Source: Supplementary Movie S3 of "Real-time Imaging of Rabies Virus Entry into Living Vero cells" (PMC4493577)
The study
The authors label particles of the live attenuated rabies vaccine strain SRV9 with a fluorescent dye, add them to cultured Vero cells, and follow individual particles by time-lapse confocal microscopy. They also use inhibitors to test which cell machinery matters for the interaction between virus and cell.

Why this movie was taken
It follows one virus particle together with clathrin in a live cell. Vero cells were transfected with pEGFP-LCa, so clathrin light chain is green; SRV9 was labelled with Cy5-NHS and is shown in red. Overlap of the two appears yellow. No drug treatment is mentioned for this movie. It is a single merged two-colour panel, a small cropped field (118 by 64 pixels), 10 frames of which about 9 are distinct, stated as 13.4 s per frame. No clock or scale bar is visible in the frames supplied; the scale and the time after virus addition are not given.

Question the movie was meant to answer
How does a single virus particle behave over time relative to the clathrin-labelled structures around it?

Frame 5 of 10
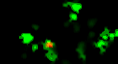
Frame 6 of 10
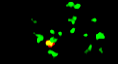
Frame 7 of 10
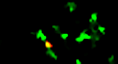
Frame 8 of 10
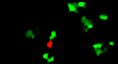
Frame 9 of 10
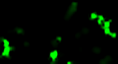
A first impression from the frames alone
Stepwise loss: clathrin leaves the virion first, then the virion disappears within the next interval. Seen: the virion overlaps clathrin in frames 1–7, is bright with no overlap in 8, and is absent in 9. Established from other work: a coated carrier sheds clathrin before moving off. Inference: this order fits uncoating followed by departure, and it is the movie's most informative event. Against it, most other clathrin structures also change place between frames 7 and 8, and detachment from the surface, a focus change or a display cut-off could hide the virion. One event cannot separate these.

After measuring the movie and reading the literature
Virus loses clathrin when other patches change too
One rabies vaccine particle does lose its overlap with clathrin one frame before it disappears, but six of the seven other clathrin patches also left their places in that interval, so the movie cannot show that the virus shed its coat and then moved off.

Rabies virus is taken into cells through clathrin-coated pits, and a coated vesicle is expected to shed clathrin before carrying its cargo inward. The first reader saw that order in one SRV9 particle: clathrin overlap to frame 7, a bare particle in frame 8, nothing in frame 9.

The sequence is in the pixels, for one particle. Green covers 29-48% of it in frames 1-4, 71-81% in frames 5-7, and none in frame 8 at any cut-off tried. It moves about 1.5 pixels between 7 and 8. In frames 9 and 10 red is exactly zero everywhere. Few random placements match the overlap in frames 6 and 7, so association before the loss is plausible.

The inference of coat loss is not supported, because the loss is not specific. In the same interval 6 of 7 clathrin patches away from the virus also lost all overlap with the next frame; in the six earlier intervals 28 of 53 did. Green correlation drops to 0.04. Against my reading, the contrast between intervals is not significant (p=0.10), and allowing 3 pixels of movement only 4 of 7 patches are lost (p=0.42). So I claim only that such losses are common in this movie, not that frame 8 is a special jump. Whether turnover, height, focus or display clipping causes them is untested; none can be measured from this file. True coat loss remains possible, about 25%.

The disappearance is a second, separate ambiguity. Red is saturated when present and zero when absent, so no dimming can be followed. Background and scale differ between frames, and S4 and S2 contain brush-like uniform patches in their backgrounds, though none is seen at this particle. Persistent spots in S4, S6 and S7 rarely go dark in one step, 5 of 531 spot-steps, so the particle may well have left the displayed plane or crop; its direction is unknown. None of the five other movies opened has a clathrin label, so the order cannot be repeated.

The paper cites the movie as entry of one particle through clathrin, with no trace or timing. Figure 3C is a still, Figure 4 and Figure S3 use a membrane dye. Abrupt clathrin loss followed by rapid movement is established for the related VSV, 98 of 133 captured particles (PMC2667253). If true here, it is that known sequence in a rabies vaccine strain. Low interest.

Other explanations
For the loss of overlap:
1. True coat loss, then departure (about 25%). For: overlap 0.71-0.81 in frames 5-7, then zero; abrupt clathrin loss before movement is known for VSV; the paper's drug tests favour clathrin entry. Against: one event; loss common at other patches; green 1 px away; no departure path. Missing test: auxilin or fast 3D imaging.
2. Chance or adjacent overlap throughout, no coat on this virion (about 10%). For: frames 1 and 4 overlap is reached at 9-10% of positions. Against: frames 6 and 7 at 0.5-1%.
3. Other, such as frame handling (about 5%). Frame 8 resembles frames 4 and 5 (far-field 0.17, 0.27; null 95% 0.11, 0.10) more than frame 7 (0.09; null 0.13); suggestive only.

For the disappearance, not separable:
a. Moved out of plane or out of the crop, inward or back to medium. For: the lower edge is about 20 px away; loss in place is rare in other movies (5 of 531 spot-steps). Untested: direction.
b. Display cut-off or image editing. For: red is exactly zero over the whole field in 9-10; S4 frames 18, 19, 26, 28 and S2 frames 3, 5, 13 show round brush-like patches in the background. Against: no such mark at this particle. How the patches arose is not known.
c. Bleaching. Against: 0 of 293 spot-steps in S7; the settings may differ.

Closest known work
Nearest: PMC2667253 (opened, passages), VSV in tom-LCa cells: clathrin rises, then abruptly disappears, and 98 of 133 captured particles then move rapidly; pits with virus last 110+/-44 s. Same: rhabdovirus, clathrin light chain, same order. Different: many events, followed after coat loss. What would be left as new: only that authentic SRV9 does the same, which one unseparated event does not establish.
PMC2592694 (opened, passages): dengue virus, clathrin signal disappears rapidly and the particle is followed to fusion.
PMC4963122 (opened, passages): rabies-G VSV in neurons; clathrin entry from dynamin sensitivity, transferrin co-transport and EM; no clathrin-loss timing in the passages read.
PMC12282144 (opened, passages): states that rabies enters in incompletely coated, actin-dependent pits.
PMC2947997, PMC3946599 (not opened; abstracts only): VSV length and actin; Australian bat lyssavirus G and clathrin.

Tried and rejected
My first claim that the 7-8 interval is a distinct field-wide jump: weakened by the object count, 6 of 7 against 28 of 53, p=0.10, and 4 of 7 against 24 of 53 with 3 px tolerance, p=0.42. The 98% figure rests on 5 objects and is not used as independent evidence.
Lateral drift: shift search gave no convincing realignment for 7-8 (best 0.21) and red stayed put.
Threshold effect on overlap in frame 8: rejected at all cut-offs.
Duplicate last frame: rejected.
Looser spot-loss rates in S4 and S6 (66/218, 97/395) include noise and moving spots; replaced by tracked spots, where most losses still had bright red within 6 px.

